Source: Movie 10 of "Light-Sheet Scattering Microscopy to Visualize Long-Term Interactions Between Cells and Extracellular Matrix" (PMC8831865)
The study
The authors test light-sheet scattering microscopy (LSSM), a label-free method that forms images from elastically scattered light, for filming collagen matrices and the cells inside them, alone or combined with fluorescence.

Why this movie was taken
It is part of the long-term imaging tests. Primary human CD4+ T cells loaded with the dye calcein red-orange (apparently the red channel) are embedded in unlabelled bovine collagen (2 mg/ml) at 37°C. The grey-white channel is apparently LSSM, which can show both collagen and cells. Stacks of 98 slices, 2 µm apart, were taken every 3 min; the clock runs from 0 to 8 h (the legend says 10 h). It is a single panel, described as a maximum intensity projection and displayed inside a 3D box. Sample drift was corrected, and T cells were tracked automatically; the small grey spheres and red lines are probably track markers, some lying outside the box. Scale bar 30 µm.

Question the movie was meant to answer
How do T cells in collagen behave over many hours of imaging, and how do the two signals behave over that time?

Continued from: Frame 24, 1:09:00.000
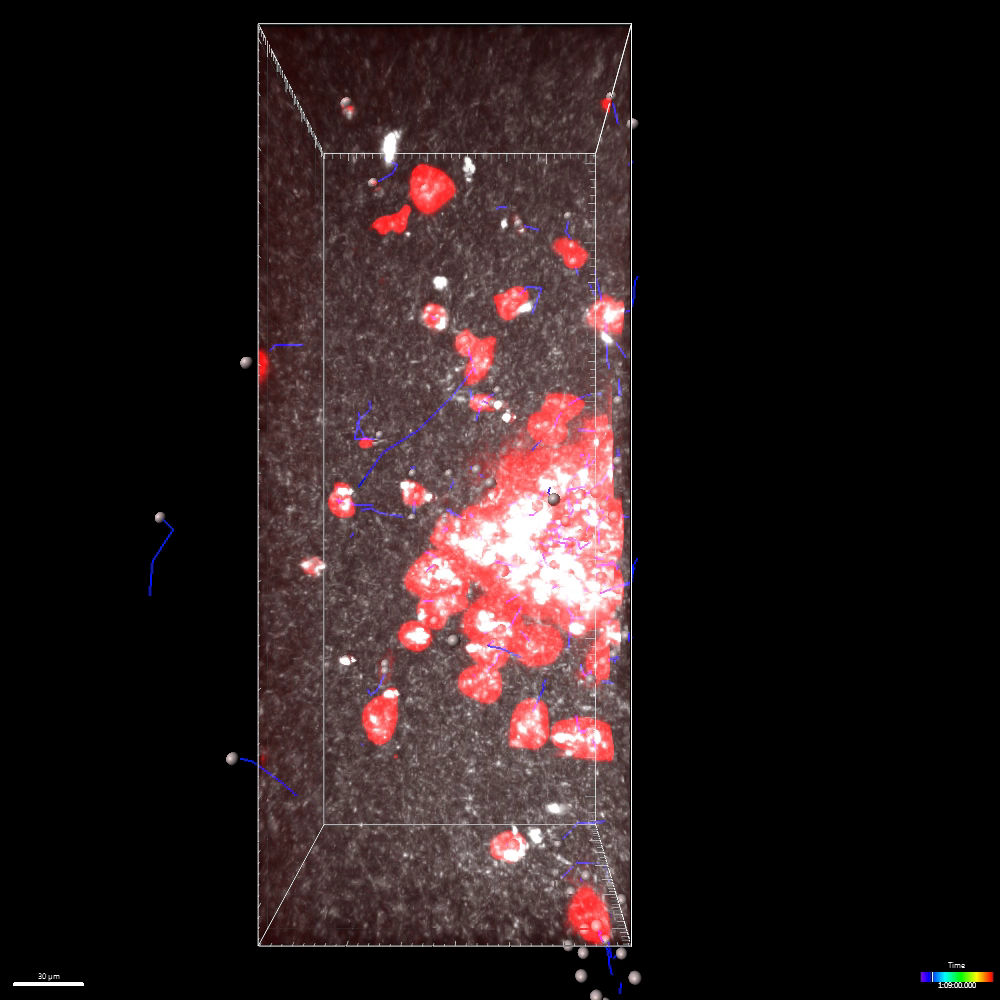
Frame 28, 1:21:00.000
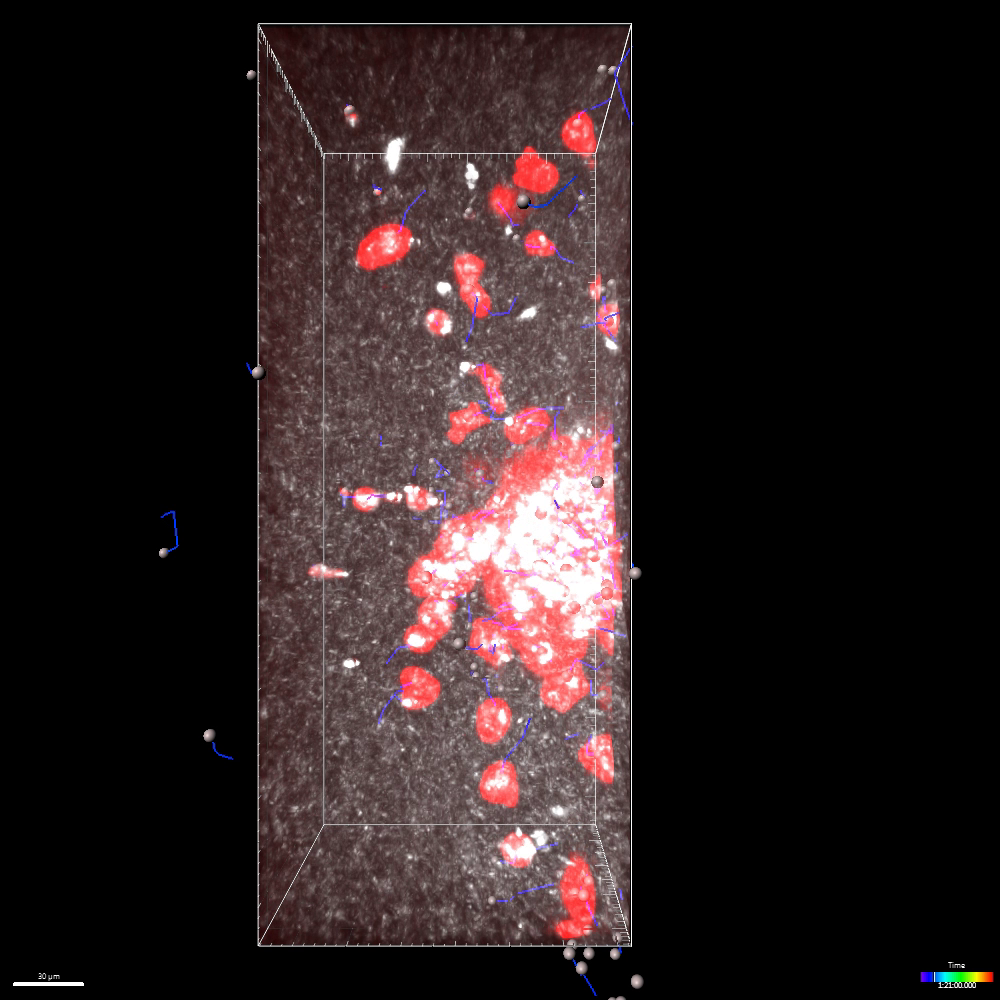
The T cells at the aggregate's upper margin now loosen as those at the lower margin did, so shedding is not confined to one side. A lobe there stretches toward a small resident cell, their outlines merge, and within 6 min the cluster separates into three angular or elongated bodies. Probably two came from the margin and one is the resident.

The fast crawler meets another cell within 3 min and slows; the pair still touches or overlaps 9 min later, twisting into a two-lobed chain, so contact probably interrupts migration. The partner leaves behind a bright scatterer, evidently debris rather than granules. Elsewhere, a compact cell moves about 10 µm toward its neighbour and a beaded scattering bridge appears between them, possibly a process.

Outer cells keep crawling at 2–3 µm/min while scatterers shift 2–3 µm, and calcein-bright cells enter near the top, so the population turns over in both directions. The fibres above the aggregate stand out less, but they do not dim: scatter from the gel around them is still rising, which lowers their contrast. They therefore give no sign of relaxing.

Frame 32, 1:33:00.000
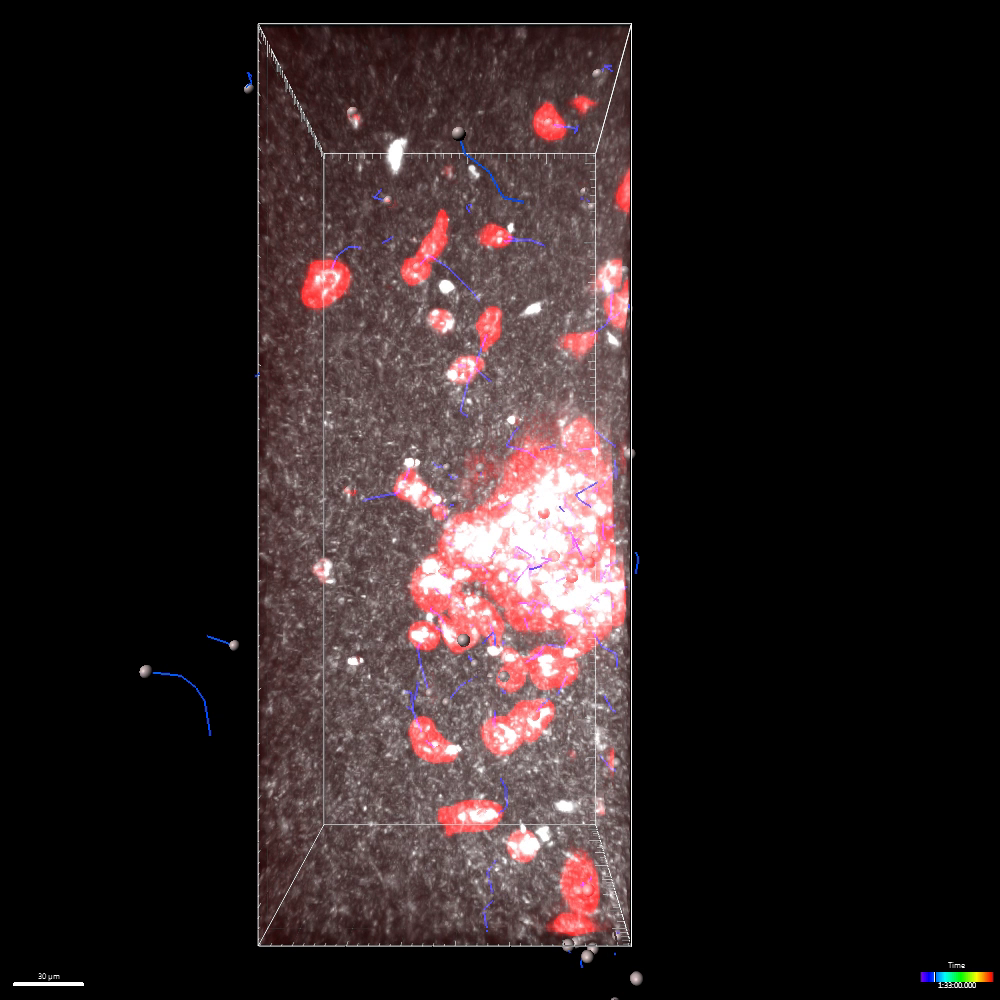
Contacts between T cells are brief and can reform, and the aggregate takes cells back. Of the three bodies at its upper margin, one rejoins the edge within about 6 min. The other two merge around the debris-bearing resident, then part by 1:33, so these encounters delay migration without ending it. The fast crawler and its partner separate within 3 min, drift about 2.5 µm/min and touch or overlap again.

The scattering bridge shortens as its outer cell closes about 20 µm toward its neighbour, favouring a cell process, though dragged debris would look alike. At the lower margin a lobe pulls free, only to pair with a cell already outside; beyond it, another turns sideways and elongates.

Calcein-free scatterers shift about 2 µm, so this movement is active. Two large calcein-bright cells near the top vanish within 3 min; one's probable track marker continues onward, supporting exit rather than death.

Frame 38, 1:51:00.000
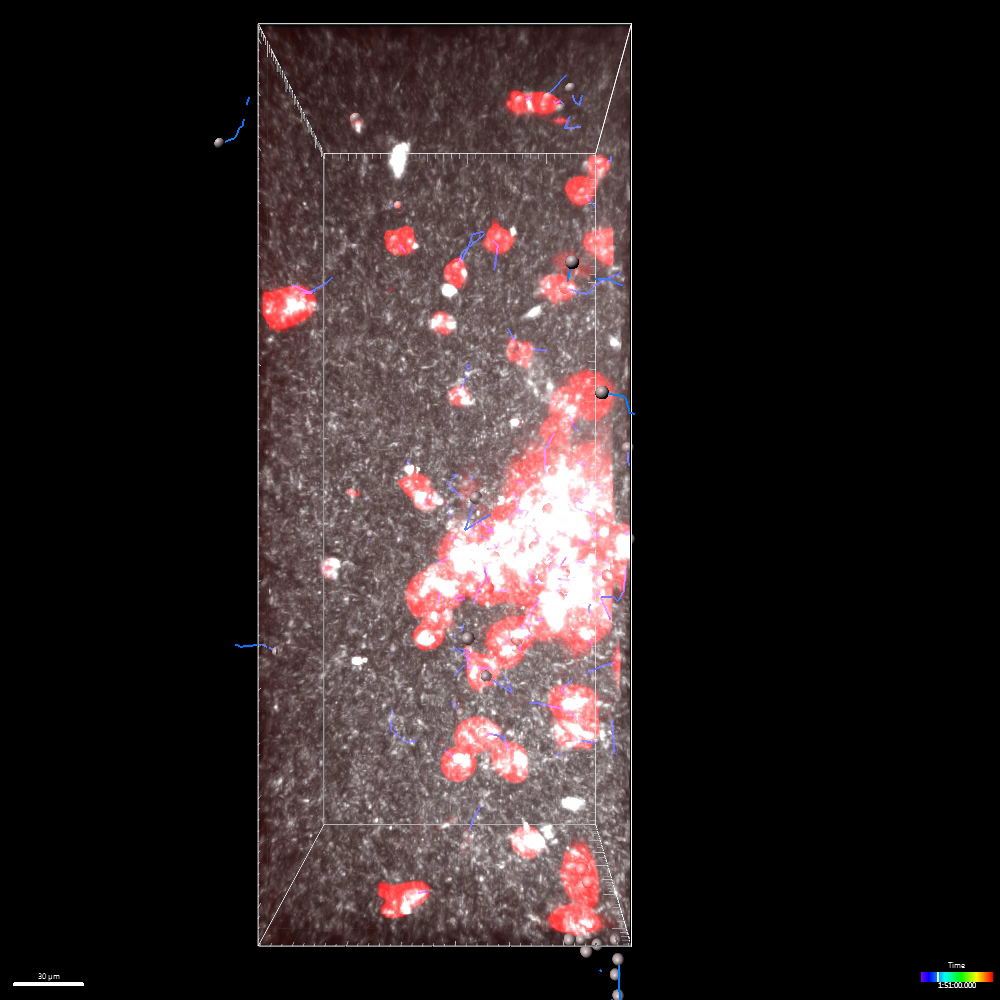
Departures from the T-cell aggregate shift to its apex. A cell there rounds up, stands clear of the margin within about 9 min, then meets a dimmer cell entering from the side. By 1:51 a neck again joins this group to the mass, so detachment is incomplete, or overlap hides it. Calcein-free scatter beside them brightens within 3 min, but as separate puncta. Debris or a dye-poor body is therefore at least as likely as collagen bundled by traction.

The fast crawler leaves its partner, covers about 35 µm in 9 min, touches a debris-bearing cell for several minutes, then the pair splits: another brief pause. The two-lobed body higher up resolves into two cells. One becomes a rod, travels about 50 µm in 12 min and then vanishes, probably out of the volume, though dye loss is possible.

Below, a cleft widens between lobes of the mass and three outer cells cluster, while another cell crawls about 45 µm away and ends with a forked outline. Scatterers move only 2–3 µm.

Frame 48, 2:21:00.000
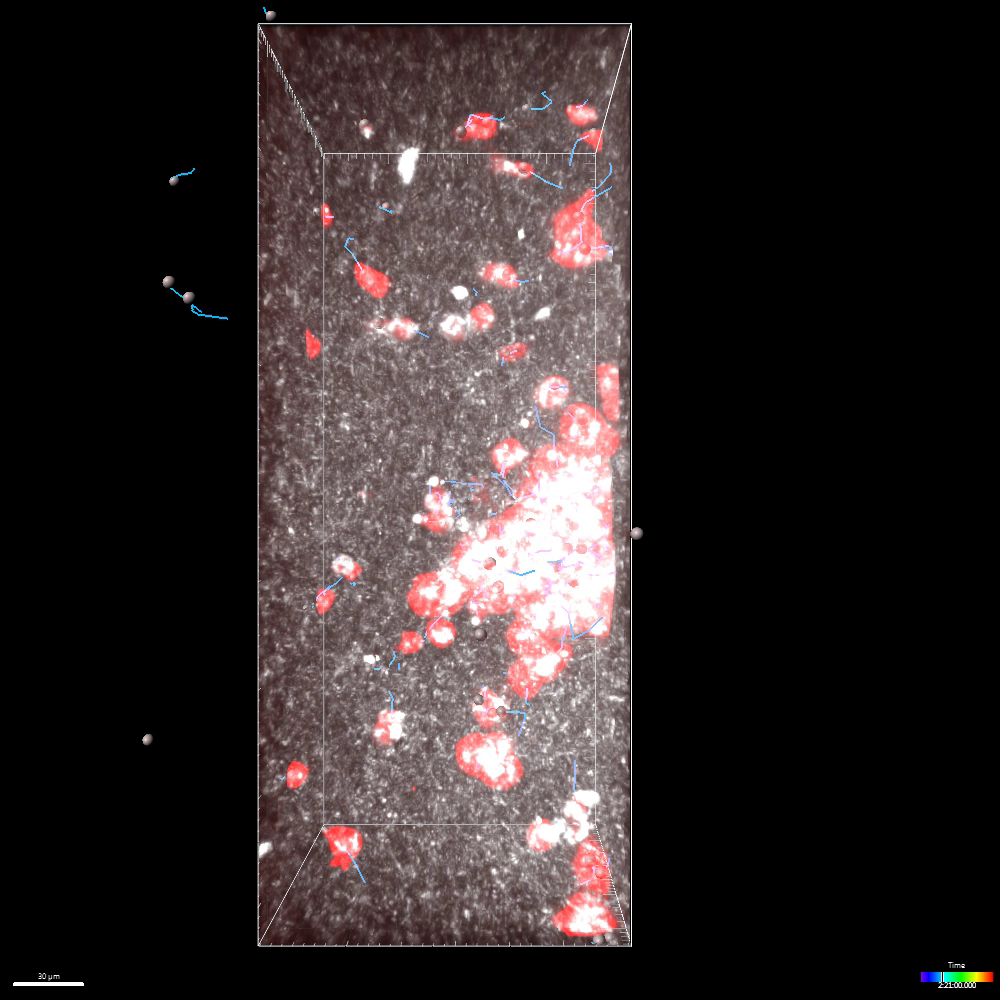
T cells now regroup away from the aggregate as well as leaving it. High beside the volume's side face, one cell retreats, then turns and covers about 45 µm in 15 min. Its outline merges with newly arrived cells into a multilobed group about 30 µm long, either adhering or overlapping in projection.

The aggregate's apex sheds more convincingly: the neck disappears and its rounded body resolves into separate cells. A lower-margin cell also breaks away and crawls about 30 µm. Farther out, the clustered cells compact into one outline, so contacts form while others fail.

Near the bright puncta, one crawler leaves at 3–4 µm/min and then stalls. Its calcein dims by 2:21 while granular scatter within it becomes conspicuous, so a cell just seen crawling may be losing dye. A second elongates and moves into roughly its former place, perhaps through the same pores. The bright patch dims only in part after about 1:57, which fits debris being moved as well as unloading fibres.

Calcein-free scatterers shift only 4–5 µm in 30 min. Across the field, calcein-bright area has fallen to roughly 60% of its first-hour level, through exit, dye loss and masking by brighter scatter. A large calcein-bright cell is cut off at the side face while its probable track continues outside, indicating exit.

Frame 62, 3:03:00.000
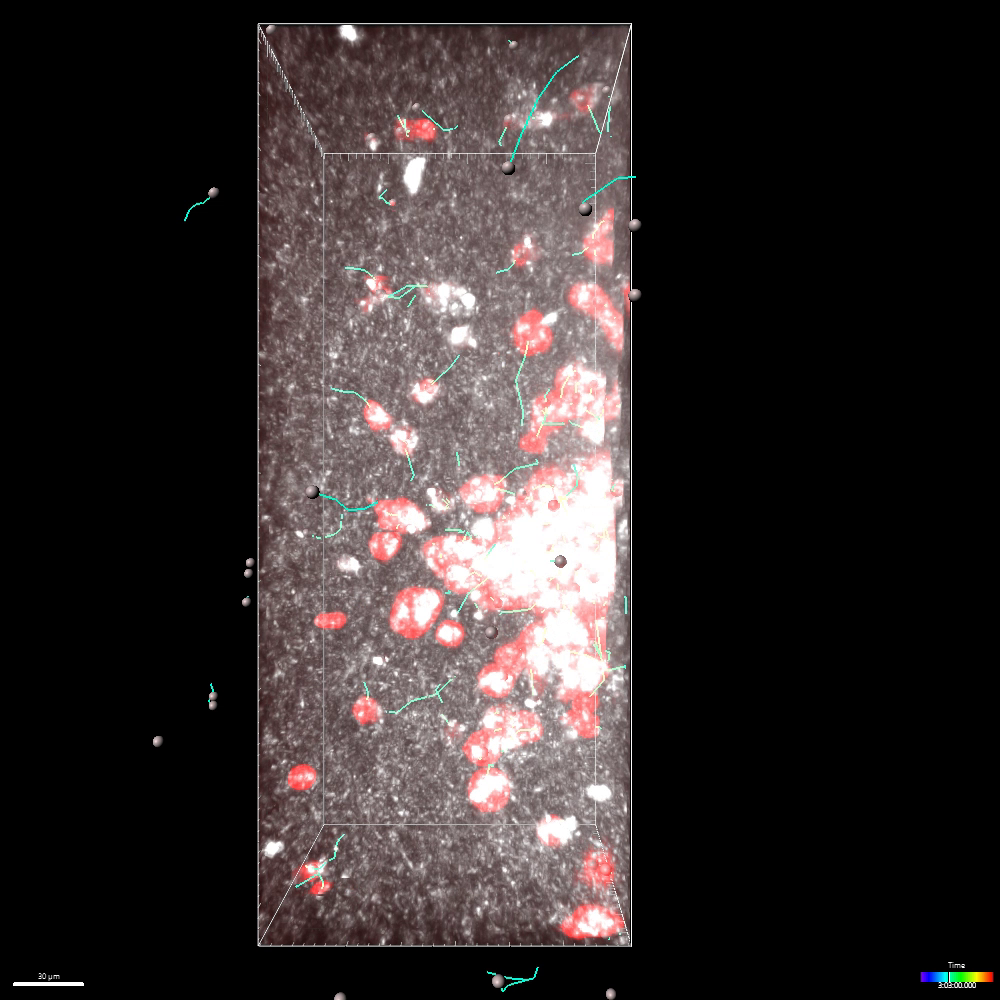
T cells join the aggregate in groups and leave it just as readily. On its upper flank, a debris-bearing cell and its neighbours connect to the mass by 2:39. Scatter is most intense there at 2:42, but by about 2:51 the branch has broken into separate cells. Piled-up cells and debris probably explain this, though briefly compressed collagen could add to it.

Cells gather at the apex until about 2:51, then a multicellular group stands apart by 3:00, perhaps pulled away while its own contacts held. Beside it, a large cell leaves the margin at roughly 3–4 µm/min. At the lower edge, a large body stays attached for most of the interval and separates by about 3:00. The compact outer cluster below opens into a chain.

The granular crawler whose calcein was dimming loses nearly all visible dye by about 2:51, yet it turns back and apparently travels about 40 µm from 2:39 (roughly 3 µm/min). Calcein-free scatterers shift only 3–5 µm in 42 min, so this is active. Scatter does not fully hide the dye, because much of the body is not saturated; the cell has probably leaked or exported it while alive. Low calcein therefore does not prove death, and strong scatter does not mark immobility. Most other migrating cells still retain dye.

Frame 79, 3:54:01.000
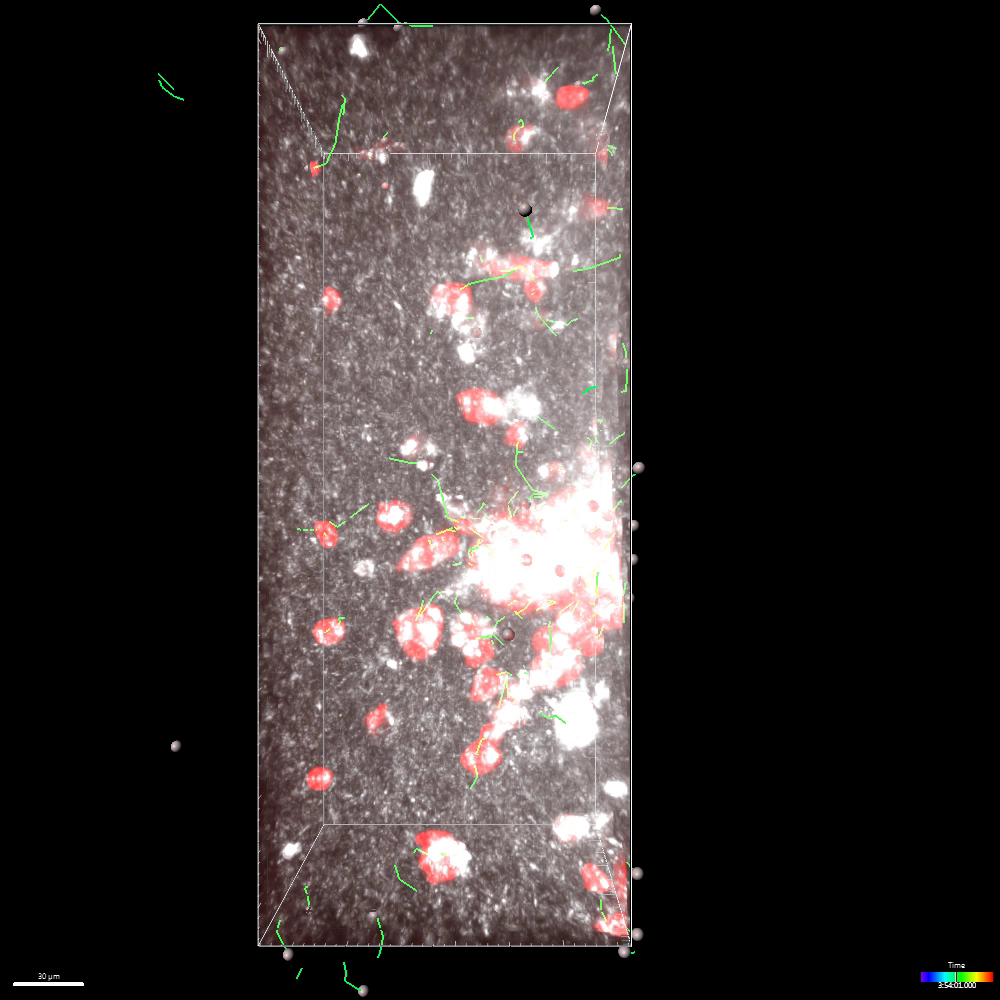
Some T cells may now be dying, although dye loss alone cannot show it. Near the lower margin, where a calcein-retaining body lay at 3:03, a rounded, intensely scattering mass about 20 µm across builds up by about 3:24 and then stays put. It has no clear calcein rim and, unlike the dye-poor crawler seen earlier, does not travel, so a dying cell with a leaking membrane is possible. Debris carried out of the aggregate, or scatter masking calcein, could look similar.

Other T cells keep crawling. Higher up, a calcein-bright cell meets a newly visible dye-poor body by 3:48 and stays beside it, perhaps held by adhesion. To one side, cells gather around a debris-bearing cell, compact by 3:33, then disperse, leaving mostly scattering material.

The group at the apex breaks up through rejoining or exit. A flank lobe pulls out by 3:39 but remains stretched beside the mass, suggesting slow release of contacts. Calcein-free scatterers shift together by 6–8 µm, so slow passive drift now adds to active movement.

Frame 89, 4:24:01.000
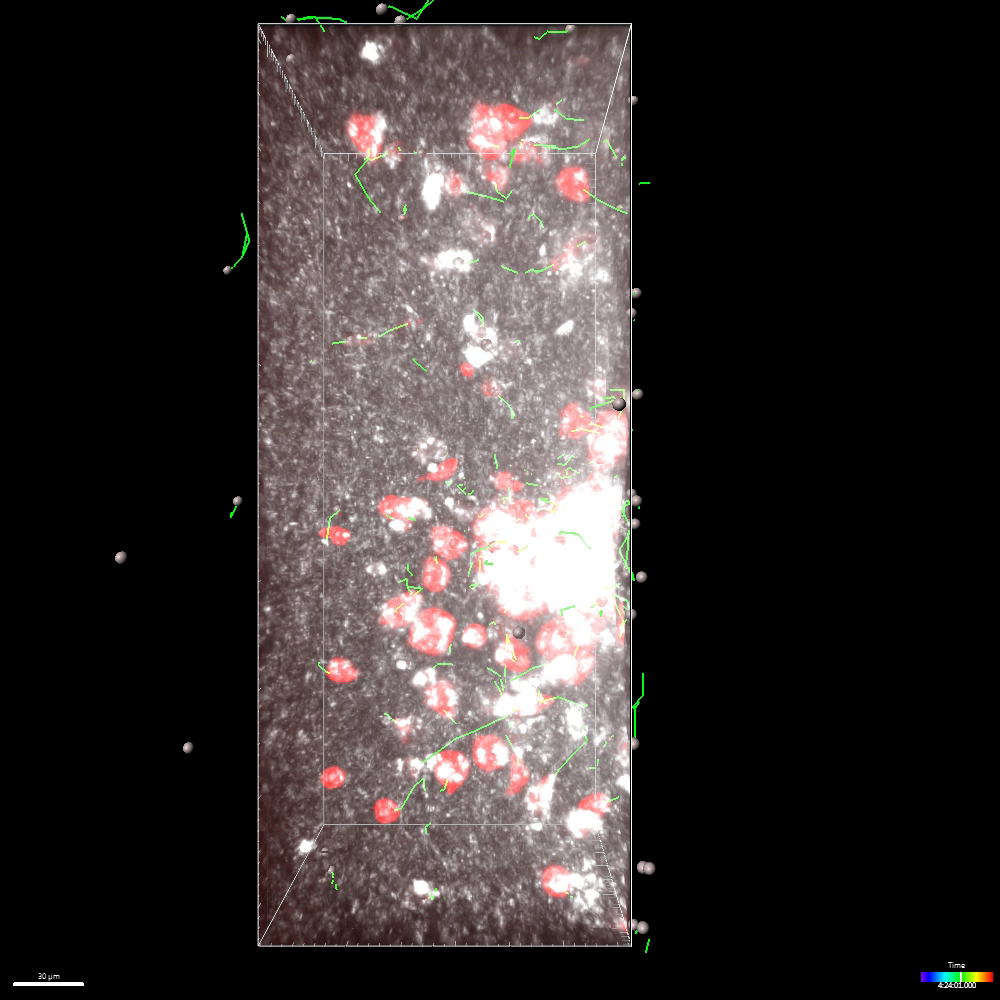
T cells keep crossing the gel, and one shows unusual persistence. A cell that had sat near static debris in the upper gel covers about 80 µm in 30 min, mostly in one direction, averaging nearly 3 µm/min. Calcein-free scatterers drift only 4–6 µm.

The calcein-bright cell leaves its dye-poor neighbour by 4:03, so that contact was brief. After 4:12 its outline shrinks and vanishes while its probable track marker remains, favouring exit through the near face over death. Conversely, a large cell appears where a marker had preceded it, evidently entering, and later joins another.

The stretched flank lobe resolves into separate cells, supporting slow release of contacts. Cells also emerge at the apex, and the lower chain opens into discrete bodies.

The supposed dying mass is reduced to dim fragments by 4:24. It may have been dispersing debris or have left in depth, so the case for a dying cell is now weaker.

